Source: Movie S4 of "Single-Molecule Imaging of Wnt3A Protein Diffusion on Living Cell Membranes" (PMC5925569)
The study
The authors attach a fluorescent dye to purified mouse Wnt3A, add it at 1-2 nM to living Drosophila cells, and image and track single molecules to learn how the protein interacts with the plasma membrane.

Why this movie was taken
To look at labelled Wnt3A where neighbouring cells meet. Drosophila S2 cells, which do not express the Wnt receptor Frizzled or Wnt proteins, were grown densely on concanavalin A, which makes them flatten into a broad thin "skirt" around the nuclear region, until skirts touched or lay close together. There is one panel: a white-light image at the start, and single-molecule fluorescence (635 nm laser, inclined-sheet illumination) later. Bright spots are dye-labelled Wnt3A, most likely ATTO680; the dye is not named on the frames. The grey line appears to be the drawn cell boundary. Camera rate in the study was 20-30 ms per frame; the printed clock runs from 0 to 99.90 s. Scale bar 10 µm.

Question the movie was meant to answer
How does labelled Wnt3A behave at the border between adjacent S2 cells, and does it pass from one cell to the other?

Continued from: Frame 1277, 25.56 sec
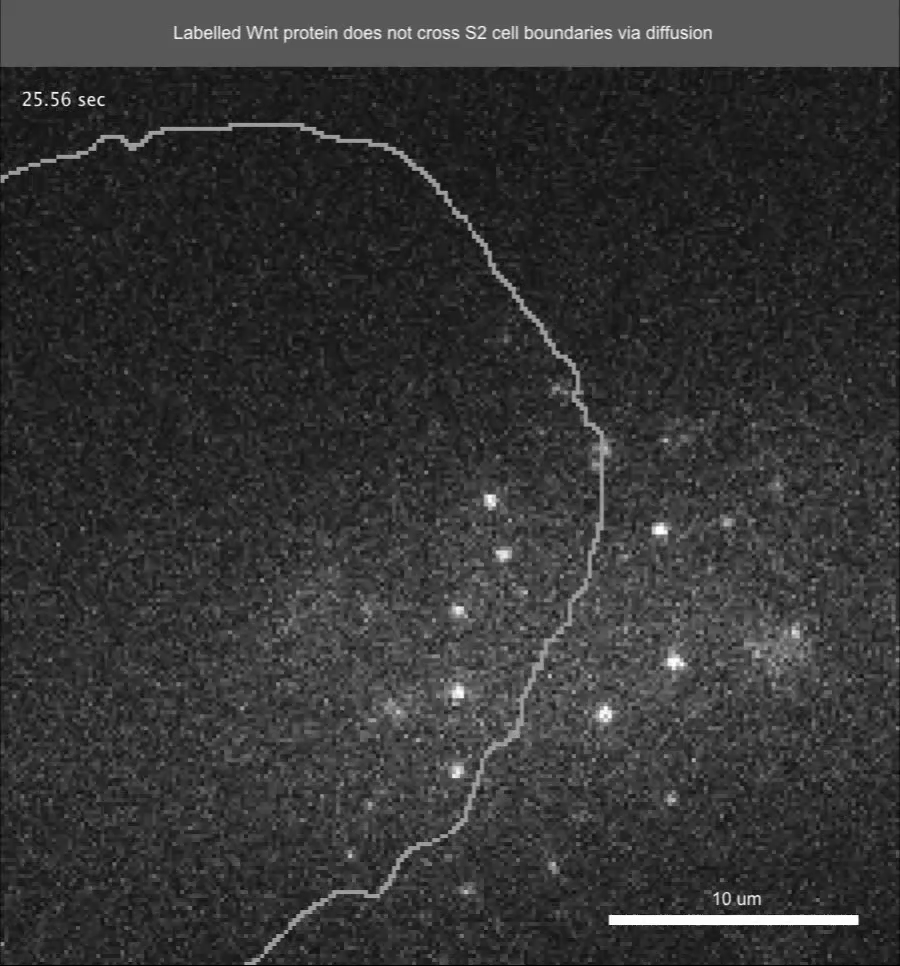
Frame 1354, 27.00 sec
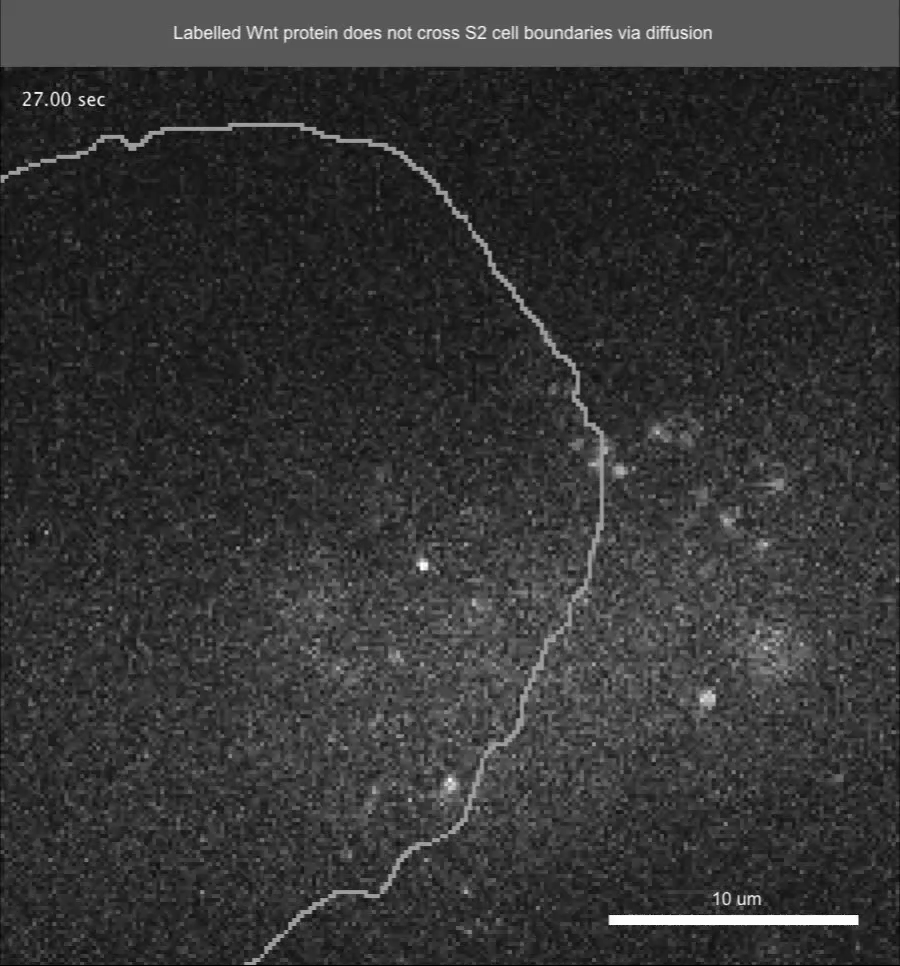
Wnt3A on the left skirt keeps approaching the border without visibly crossing. One molecule moves about 2 µm toward the margin by 26.10 s, then probably runs parallel to it, about 1.5 µm inside, until 26.82 s. The spot just across the line at 27.00 s lies where a right-side spot sat until about 23.9 s, and the weak signals on the line and its left have been fixed for many seconds. A reused or blinking site therefore explains it better than passage.

The molecule working along the lower margin is still there, 0.2-1 µm inside the left edge. Another bright molecule appears on that margin at 26.82 s and is gone by 27.00 s with no clear successor on either side, favouring brief capture, blinking or bleaching over handover.

Elsewhere on the left, a spot is fixed from 25.92 s at a place where a molecule was held until 21.2 s. A streak about 1.5 µm long appears beside it only afterwards, at 26.10 s, so it is probably a separate fast, barely attached molecule. On the right cell, a fixed molecule vanishes after 26.46 s, while a mobile one wanders about 2 µm without nearing the border.

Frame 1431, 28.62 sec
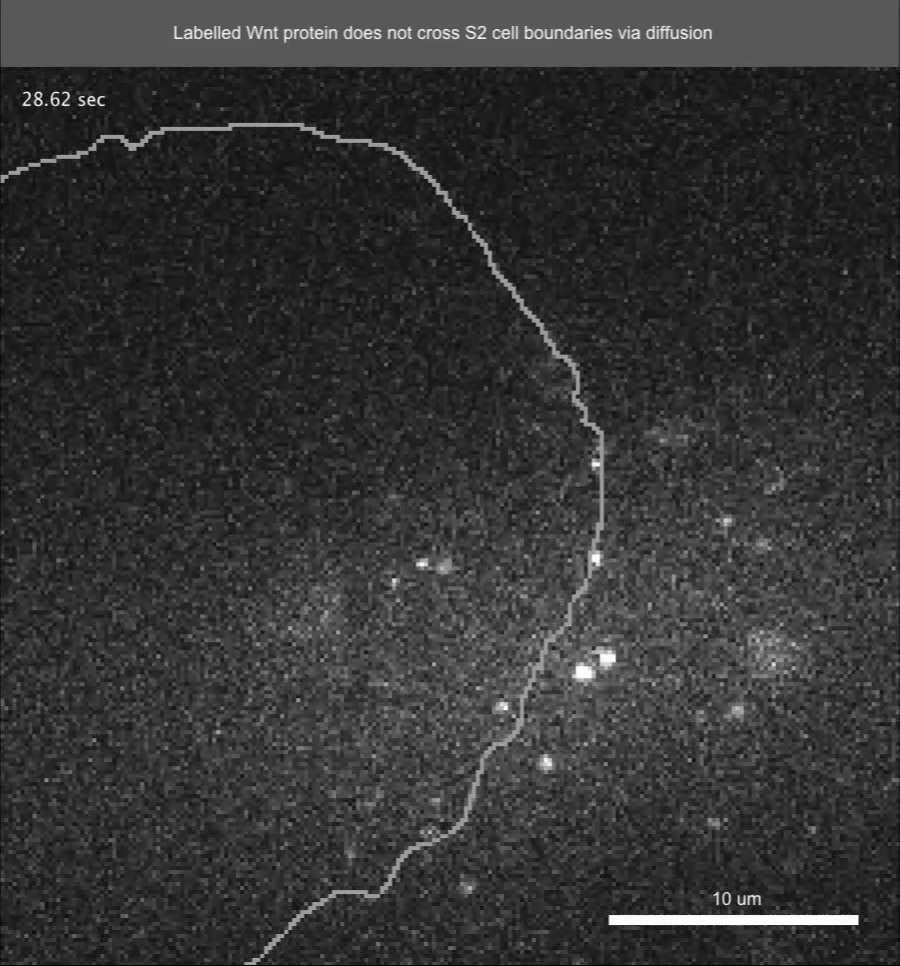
Wnt3A crowds the contact zone while both skirts partly hold it at the edge. By 27.90 s two bright molecules flank the line. The left one settles about 0.8 µm short of it and is seen there from 28.08 to 28.62 s, apart from one dark view, which fits capture at the edge. The other, with no left-side source just before, lingers on the line or its right side until 28.26 s. It then probably steps about 1 µm at a time into the right cell, 1.7 µm inside by 28.62 s. Meanwhile a second right-cell molecule moves alongside it, and a third is followed from 2 µm inside to the line by 28.62 s.

The molecule that had been working along the lower margin withdraws instead, reaching about 1.7 µm inside the left skirt before it is lost after 27.72 s. That is a clear approach and retreat.

Higher on the margin, the site just across the line stays lit until 27.36 s. The weak spot on the line's left is fixed and present throughout, as it has been from the earliest fluorescence views, so no crossing is needed to explain it. One left-skirt spot stays fixed beside a wanderer.

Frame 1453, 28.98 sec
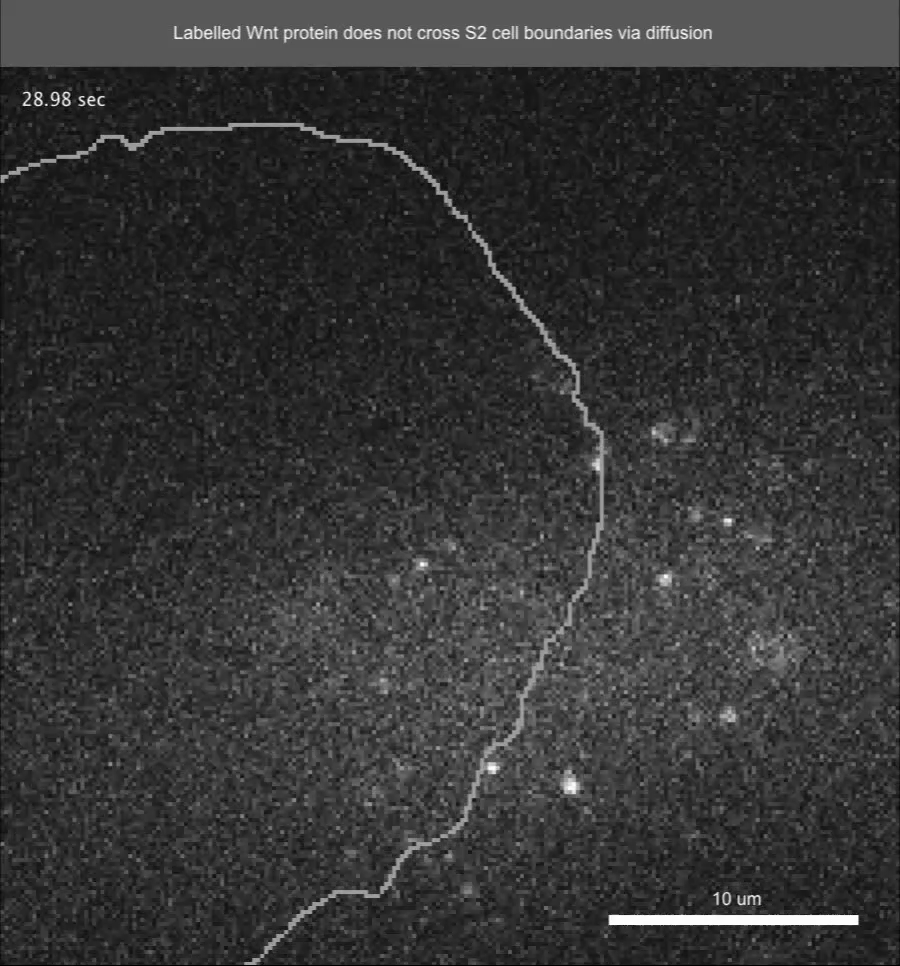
Wnt3A held at the contact zone is lost without a clear handover. The left-skirt molecule captured just short of the line since 28.08 s is gone by 28.80 s. At 28.98 s a spot sits just inside the right cell, about 2.5 µm away, but nothing visible connects the two. At roughly 1 µm²/s a molecule would typically cover 1.2 µm in that time, so bleaching or detachment plus a fresh landing is likelier than crossing, though not proven.

The right cell's bright pair drops to one by 28.80 s, still about 1 µm inside the line, and to none by 28.98 s, with no matching left-side arrival. A new right-cell spot holds still from 28.80 s, too far from earlier ones for easy linking, so it probably landed there. Below, a mobile molecule drifts about 1.3 µm, staying on its own side.

The upper spot on the line dims and returns in place, favouring blinking of an anchored molecule. Farther left, one molecule stays fixed beside its slow wanderer.

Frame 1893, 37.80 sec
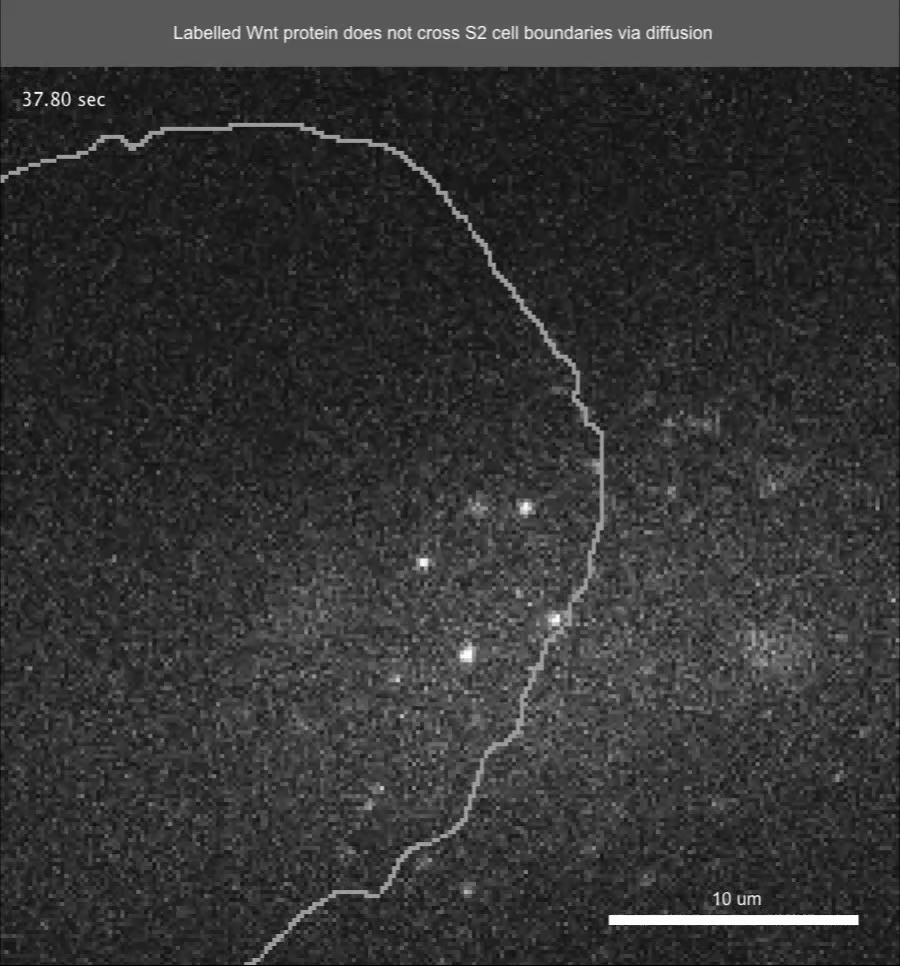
Wnt3A on the right cell now works along the line without passing it. A bright molecule sits on the line at 29.16 s and is followed for about 2 s, straying up to 0.8 µm into the right cell but no more than 0.3 µm to the left, within the uncertainty of the drawn edge. A spot in the same stretch at 31.50-32.04 s also strays only rightward.

Durable holding sites persist. One left-skirt molecule stays in place while its brightness varies, and a spot low on the right-hand side does the same, as expected for anchored proteins, glass-bound protein or clusters. A right-cell site is lit from 30.42 to about 34.2 s, then lost.

At the lower margin, two bright molecules flank the line at 34.92 s, less than 1 µm apart. The right one had already settled there by 34.74 s, probably from about 1 µm away on its own side, at almost the same place as the spot at 28.98 s. The left one lasts a single view, and both are gone by 35.10 s, so this is not one molecule mid-crossing.

Higher up, a left-edge molecule stays about 0.4 µm short of the line from 35.82 to 37.80 s while a right-hand neighbour comes and goes. No transfer is seen.

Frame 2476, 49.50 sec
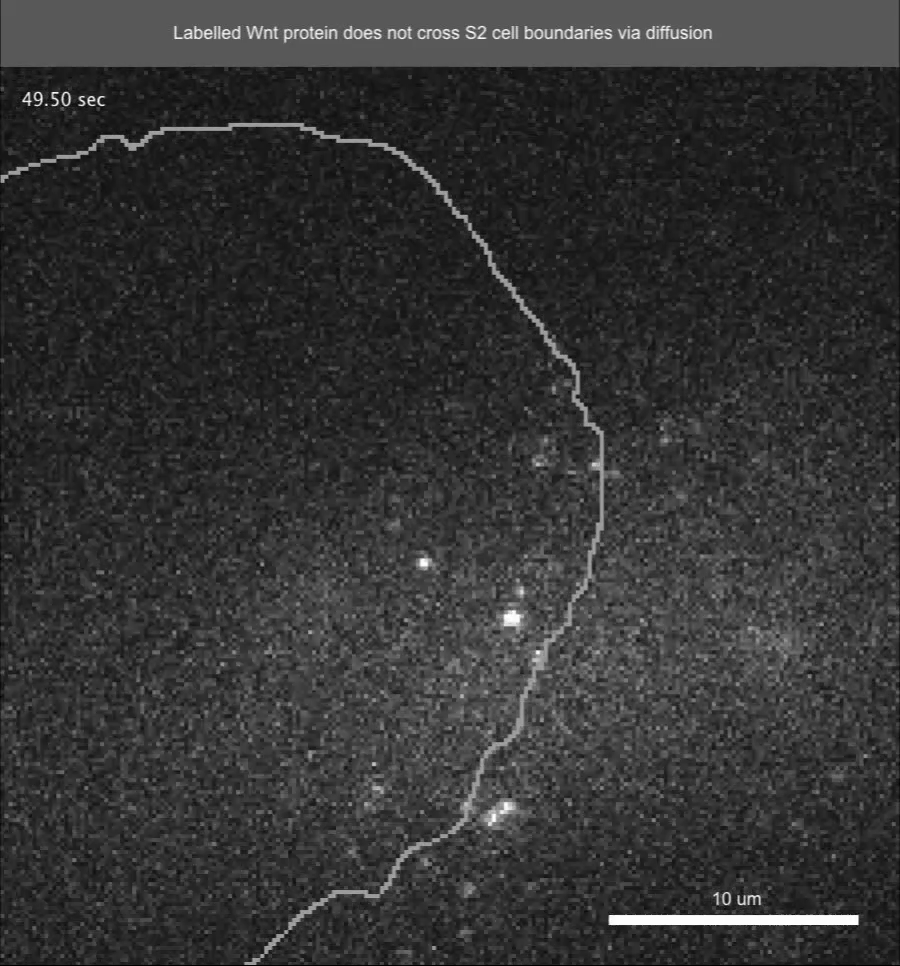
Wnt3A on the left skirt twice works along the border for seconds and stays inside it. From 39.42 to 41.58 s a bright molecule wanders 0.2-0.7 µm short of the line. From 45.00 s another comes in from about 2 µm inside, reaches the line within half a second and stays at or within 1 µm of it until 48.60 s, with no lasting excursion beyond. At about 0.7 µm²/s free diffusion would typically carry it 3 µm in that time, so the edge probably reflects it or loosely holds it.

The right-cell spots at 41.76 and 43.74 s each last a single view, and the second is gone by 43.92 s, over a second before left-skirt spots near the line at 45.54 s. Both of those can be followed back into the left skirt, so they landed or diffused there and did not cross.

Bright molecules are otherwise scarce near the line at 47.52 s, and several return by 49.50 s, consistent with fluctuating landing and loss. The long-held left-skirt spot is missing between 45.18 and 47.34 s, then returns in the same place, favouring a blinking anchored dye or a reused site. The elongated right-cell signal at 49.50 s resolves into two peaks about 0.6 µm apart, probably neighbours.

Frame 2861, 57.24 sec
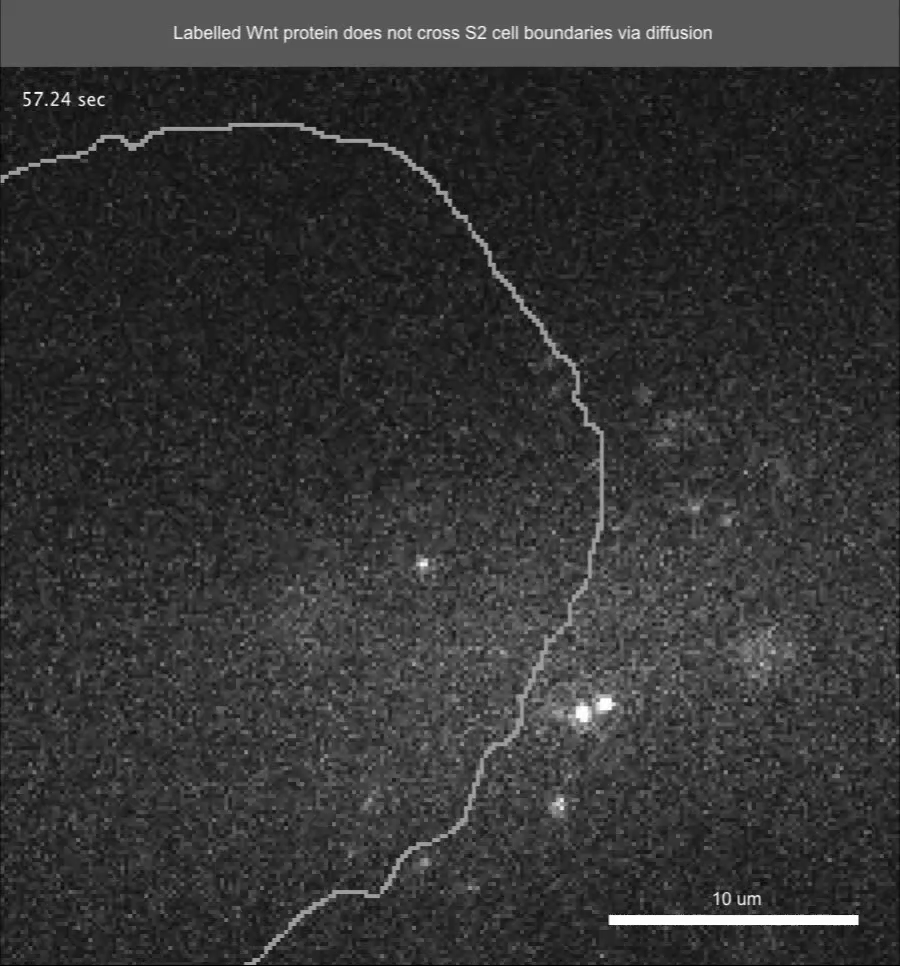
Wnt3A passes through another lull and refill, while weak holding sites outlast the bright molecules. By 53.28 s no bright spots remain near the line, but by 55.98 s both skirts carry them again, consistent with landing from the medium. The long-held left-skirt site disappears for about a second around 52 s and recovers in place, again favouring a blinking anchored dye or reused binding site.

Deeper in the right cell, one weak spot is fixed from 52.7 s at the site that went dark at about 31 s, so that site was refilled or reactivated after 20 s. Its neighbour moves in every view yet stays within about 0.5 µm of its mean position from 50.58 to 57.24 s. Freely diffusing at 0.7 µm²/s it would have spread over 4 µm, so it is confined, perhaps by a cytoskeletal corral or proteoglycan cluster.

The bright molecule just right of the line at 50.76 s has no bright spot within 3 µm in the view before, and the left-skirt candidate was lost about a second earlier, so it probably landed. The right cell's later bright spot is lit at 55.80-55.98 s, dark until 56.70 s and back in place from 56.88 s, as expected for blinking. A second appears about 0.9 µm from it at 57.24 s; the left-skirt molecule, 5 µm away, was already gone.

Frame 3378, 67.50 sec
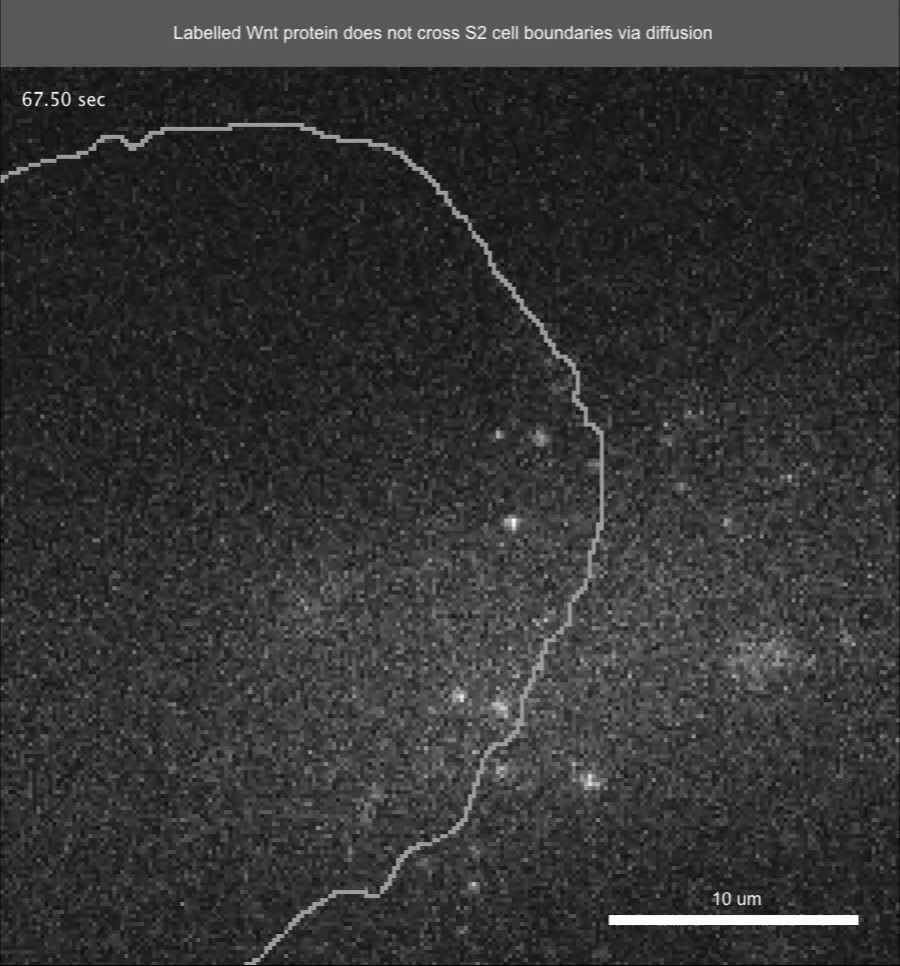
Wnt3A on the right cell gives a clear approach to the border and return. A bright molecule appears about 0.9 µm inside the edge at 59.58 s, while the held spot nearby is still lit, so it is a newcomer and not that spot released. It drifts to within 0.3 µm of the line by 61.20 s, is dark for two views, is seen again at the line at 61.74 s, then moves back to about 1.8 µm inside by 64.26 s. It is lost after 64.98 s. Apart from those brief gaps it can be followed throughout and never passes to the left.

On the opposite edge, a left-skirt molecule holds about 0.5 µm short of the line from 61.56 to 64.98 s. At 62-63 s these two molecules sit on opposite edges without exchanging. Both are gone at 65.16 s with no bright arrivals across the line, favouring bleaching or detachment. By 67.50 s both skirts have refilled nearby.

The held right-cell spot itself flickers in place and is last lit at 59.94 s. Higher on the left skirt a spot stays fixed throughout, and a weak right-cell site persists, so anchoring continues. The long-held left-skirt molecule is last seen at about 62.5 s and does not return.

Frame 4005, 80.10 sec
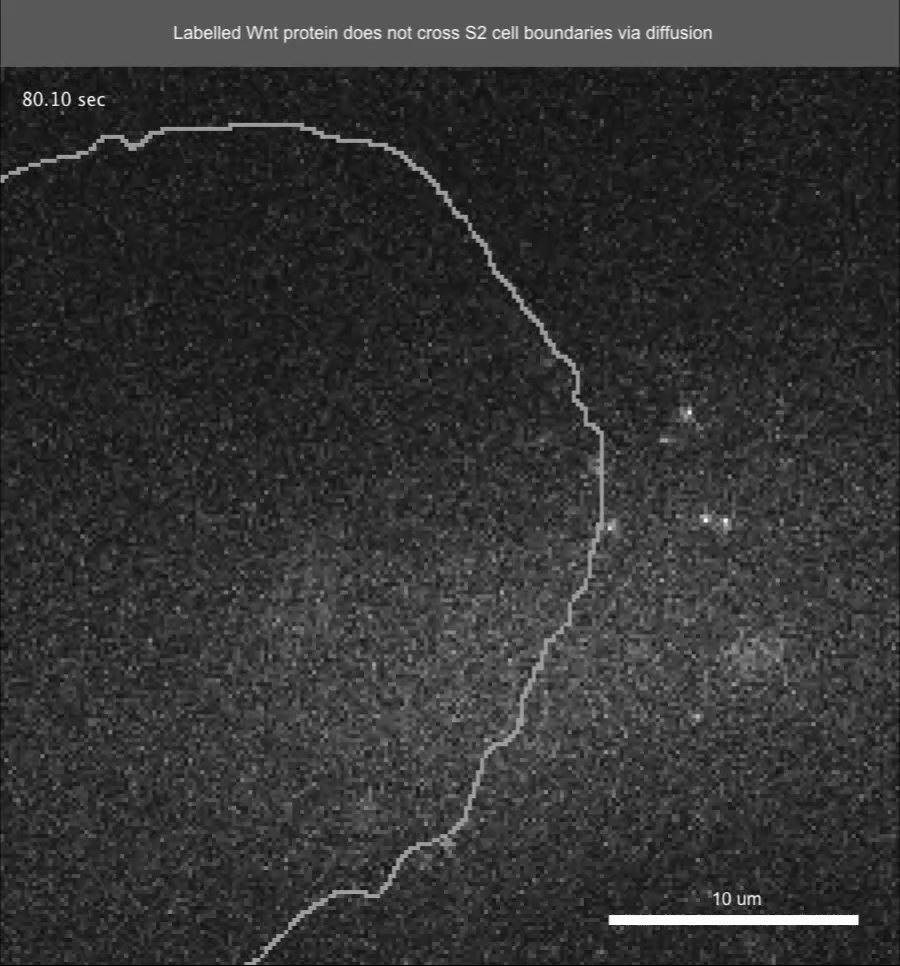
Wnt3A largely drops off the left skirt while the right cell keeps several holding sites, a local imbalance that turnover alone can explain. The left skirt's brightest molecule can be followed without a break from 67.50 to 72.54 s, roaming about 0.6 µm per 0.18 s between 0.8 and 4 µm from the line. It nears the margin and turns back without crossing. After 76 s that side holds almost no bright spots, and by 80.10 s only faint fixed ones remain high up.

On the right edge, a molecule hugs the line from 70.56 to 71.28 s, so the bright spot about 2 µm away at 71.64 s may be the same one; the left-skirt molecule is visible at the same time, so neither came from it. Higher up, a right-side spot is held just inside the edge at 76.9-78.1 s, then shifts about 0.8 µm along the margin by 80.10 s, keeping within 0.7 µm of the line on its own side.

Lower on the margin, a right-side spot is lit at 73.80 and 75.96 s but not between; a left-side neighbour is visible at the second time, so they are separate molecules. Deeper in the right cell, two sites 0.8 µm apart are repeatedly occupied, supporting anchoring or reused binding sites. No transfer is seen.

